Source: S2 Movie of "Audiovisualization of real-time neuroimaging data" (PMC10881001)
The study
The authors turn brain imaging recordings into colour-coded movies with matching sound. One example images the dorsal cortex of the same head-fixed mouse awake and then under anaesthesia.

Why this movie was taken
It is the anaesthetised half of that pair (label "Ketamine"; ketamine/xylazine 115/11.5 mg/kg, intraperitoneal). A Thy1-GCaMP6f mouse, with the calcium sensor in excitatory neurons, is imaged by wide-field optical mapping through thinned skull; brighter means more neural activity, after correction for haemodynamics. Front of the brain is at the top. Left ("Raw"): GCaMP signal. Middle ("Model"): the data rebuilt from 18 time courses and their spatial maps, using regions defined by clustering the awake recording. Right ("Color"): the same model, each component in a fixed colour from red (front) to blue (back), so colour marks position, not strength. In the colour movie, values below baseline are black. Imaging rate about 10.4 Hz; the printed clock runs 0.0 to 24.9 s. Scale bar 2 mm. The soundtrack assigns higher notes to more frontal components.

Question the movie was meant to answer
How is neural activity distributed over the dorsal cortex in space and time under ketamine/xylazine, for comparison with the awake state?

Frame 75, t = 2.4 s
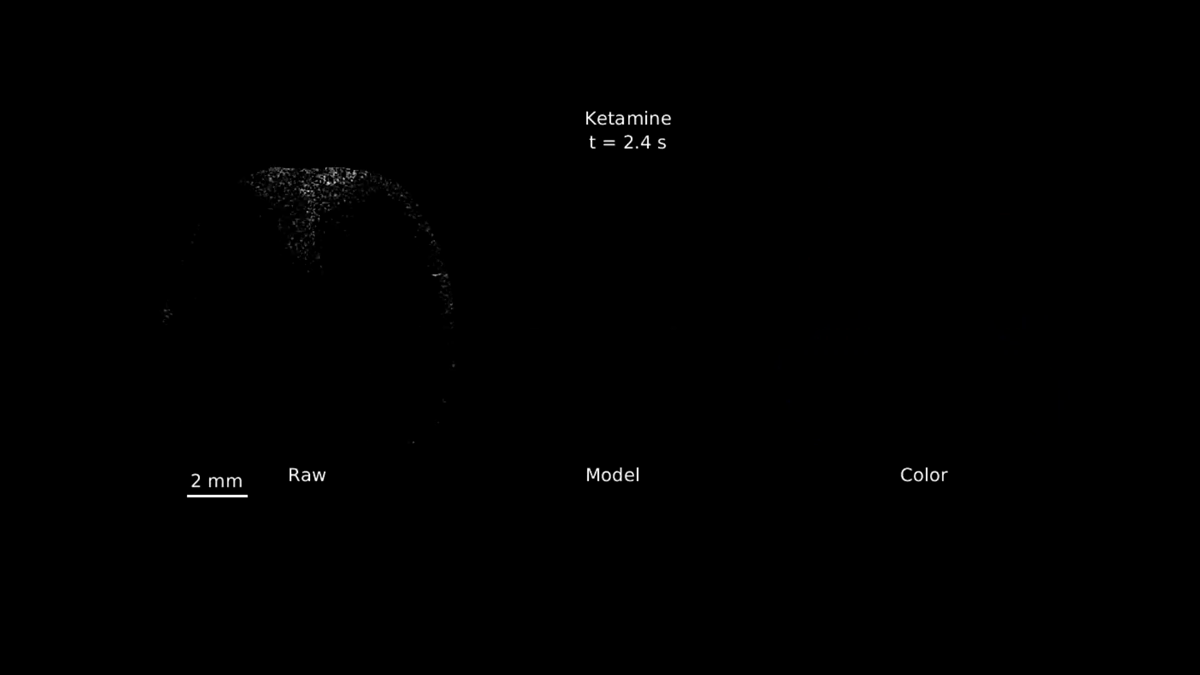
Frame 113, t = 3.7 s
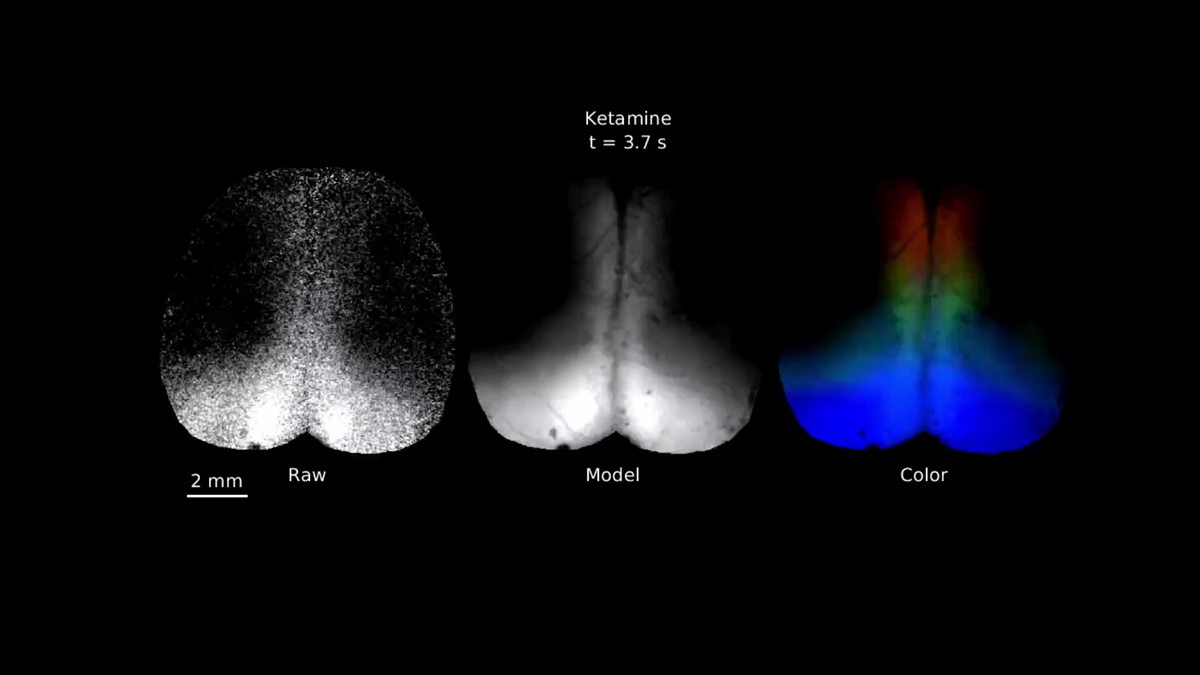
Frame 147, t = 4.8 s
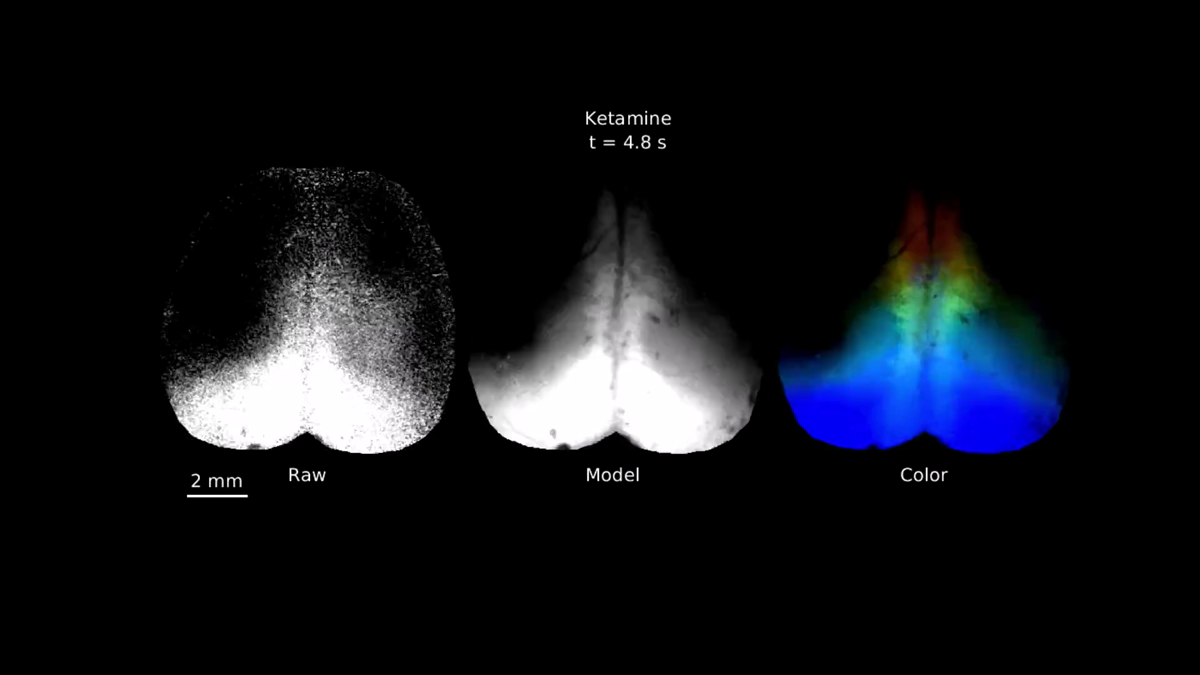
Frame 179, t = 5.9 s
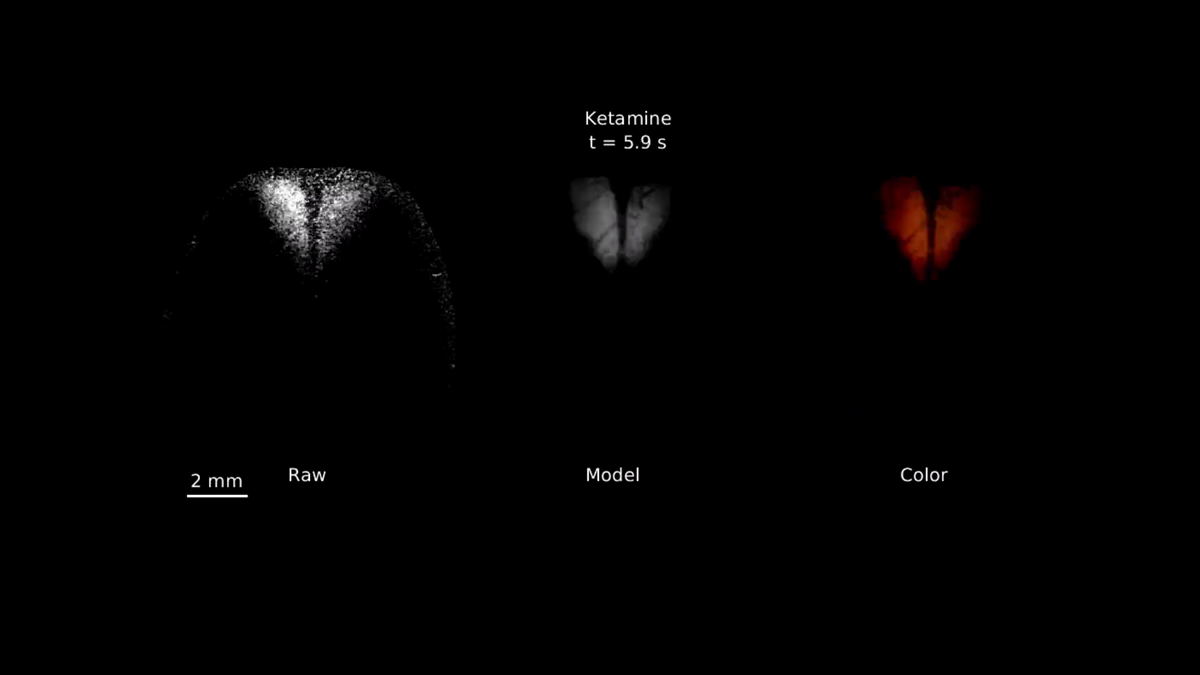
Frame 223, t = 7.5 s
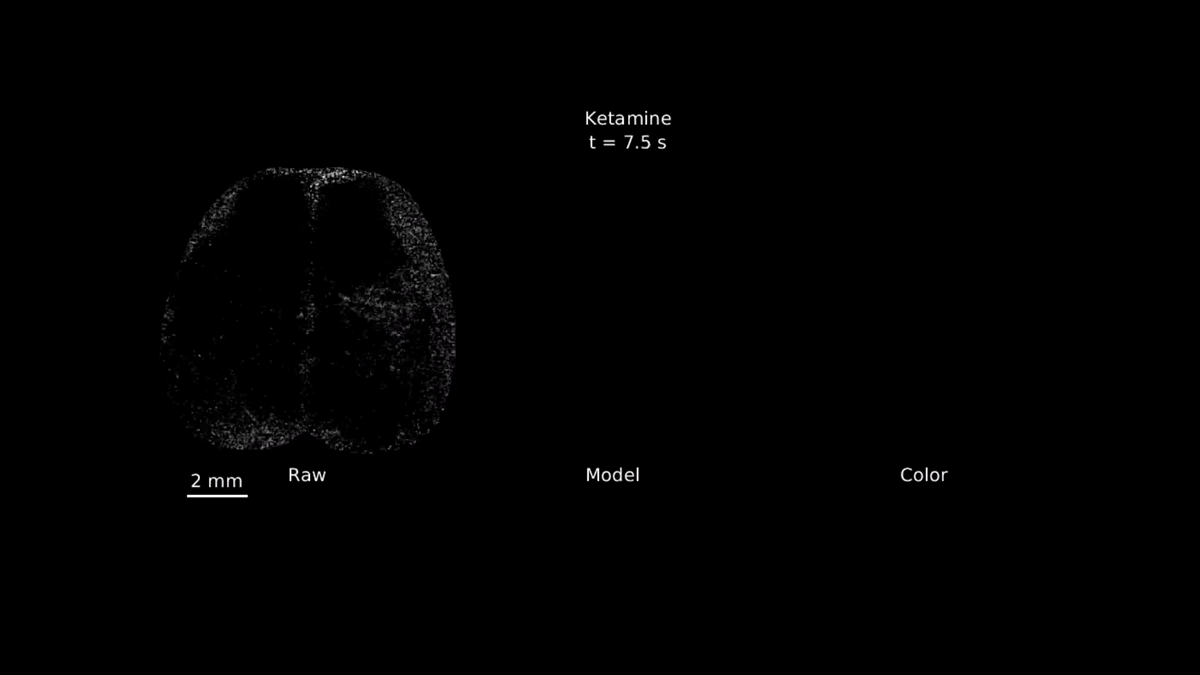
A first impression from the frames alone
Starting site depends on the interval since the previous wave, giving short–long pairs. Seen: anterolateral starts came early (2.8 s after 2.5 s, 16.2 s after 15.8 s, 20.2 s after 19.8 s). By the count in the notes, 11 anterolateral starts had a median interval of about 0.4 s, against about 0.65 s for 30 frontomedial starts. A single fixed frontal pacemaker does not predict this. Inference: two initiator pools with different recovery times, or a delayed lateral return or thalamic rebound triggered by a medial wave. The background does not mention two initiation modes.

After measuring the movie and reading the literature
Side-started brain waves come early
In one anesthetized mouse, brain waves that light up the outer front of the cortex first came sooner after the previous wave, partly because the outer front runs ahead and partly because the whole beat arrives about a tenth of a second early.

Not possible here: a second anesthetized animal, full-rate onsets, or any recording of thalamus. Everything below is one mouse and one minute.

Under ketamine/xylazine this cortex beats at about 1.7 Hz. Most beats first appear beside the midline at the front; 13 of 101 first appear in the outer frontal cortex, nearly always on both sides. These starts are plain in the raw panel.

The reader's interval difference holds. Ten lateral onsets came a median 0.40 s after the previous onset, 73 medial ones 0.67 s. The 35 s the reader never saw give means of 0.40 s (n=5) and 0.73 s (n=43). In all four panel and threshold settings every lateral-led cycle (10 of 10 to 14 of 14) was shorter than the median of the others. I count fewer lateral starts in the first 25 s (5-9) than the reader's 11.

Timing by first light mixes two things: the outer cortex running ahead, and the beat itself moving. I first judged that the medial beat was nearly undisturbed, since it was only 0.05-0.10 s early and not significantly so in some settings. A further test went against that. When model beats were passed through the movie's sampling, clipping and my own classification, a lateral lead alone matched the two measured differences in 0 of 12 settings; an advance of the whole beat by 0.15 s matched in 12 of 12, and by 0.10 s in 10 of 12 on the raw panel but 4 of 12 on the model panel. The best description is therefore a premature beat: lateral cortex leads, and the medial beat also comes early. The simulation assumed pulse shapes and yielded fewer lateral beats than seen, so the size is approximate.

The reader was thus right that a fixed frontal pacemaker does not suffice, but two pools with different recovery times are not shown. Lateral starts follow beats the lateral cortex skipped in 9 of 46 cases against 4 of 54, p=0.08: suggestive only. The next medial interval is slightly longer, 0.63 against 0.59 s, but not significantly where tested. Cause, recovery and thalamic rebound are untested.

The source paper says some waves 'originate in peripheral components', and Fig 2C shows irregular lateral beside regular medial traces, without intervals. The nearest paper, PMC10011502, describes several wave modes and pooled intervals under the same drug. What is left as new is the link between starting site and an early beat. The awake movie of the same mouse lacks the rhythm.

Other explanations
(1) Lateral lead on an undisturbed medial beat (my earlier reading). FOR: shuffling leads over beats gives -0.11 of -0.23 s; a simple simulation gives medians 0.40/0.63 (lead set close to the data). AGAINST: 0 of 12 settings once sampling and classification are modelled; observed onset difference beyond shuffle in 24 of 24 settings (p<=0.014). About 10%. (2) Two initiator pools with different recovery times (first reader). FOR: a fixed medial pacemaker fails, as the reader said. AGAINST/UNTESTED: nothing here measures recovery; no L after L is uninformative (0 vs 1.7 expected; 1 seen at raw threshold 60). One rhythm with premature beats explains the same data. About 15%. (3) Skip-then-lead, as a contributor. L follows low-AL waves in 9/46 and high-AL waves in 4/54, p=0.08; previous AL before L vs M, p=0.14; AL lag-1 r=-0.18, p=0.04. AGAINST: 37 of 46 low-AL waves are not followed by L. About 30% as contributor. (4) Lateral return or thalamic rebound: not testable; frames before L are often dark, but a sub-baseline or fast return would be hidden. About 10%. (5) Sampling/clipping artefact: modelled in a check and biases the medial difference the other way (about 0 to +0.02 with no advance). Under 5%.

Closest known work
Nearest: PMC10011502 (opened): K/X GCaMP6f, one hemisphere, two mice; three propagation modes per mouse, more frequent antero-posterior and less frequent postero-anterior, with inter-wave interval distributions. Same: drug, sensor, several modes, intervals. Differs: intervals are per pixel and pooled; not tied to starting site in passages read. PMC7189682 (opened): K/X Thy1-GCaMP6f; origins mostly prefrontal, one of two mice with a wider frontal spread and a posterior spot; no interval by origin in passages read. PMC5401891 (opened): voltage imaging, barbiturate; wave motifs with different origins. PMC10881001 (source, opened): peripheral starts named. PMC8790481 (abstract only): local adaptation generates slow oscillations in a model. Left as new: lateral-led beats are early, bilateral, and bring the medial/posterior beat forward, in one mouse. Ten searches of open papers only.

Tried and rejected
My earlier claim that the medial beat carries on undisturbed: dropped after checks. Intermediate frames: viewer returns the nearest kept frame, so onsets at full rate are not recoverable. Lag-1 of onset intervals (-0.43) as proof of short-long pairs: quantisation and the lead make it negative, and FM-FM lag-1 is +0.18. Strict alternation: not shown (0 vs 1.7 expected). Long time since the last AL pulse as trigger: not supported; median 0.41 s before L vs 0.63 before M. Awake rhythm: 1.4-2.0 Hz power fraction in FM 0.08 awake vs 0.54 K/X.

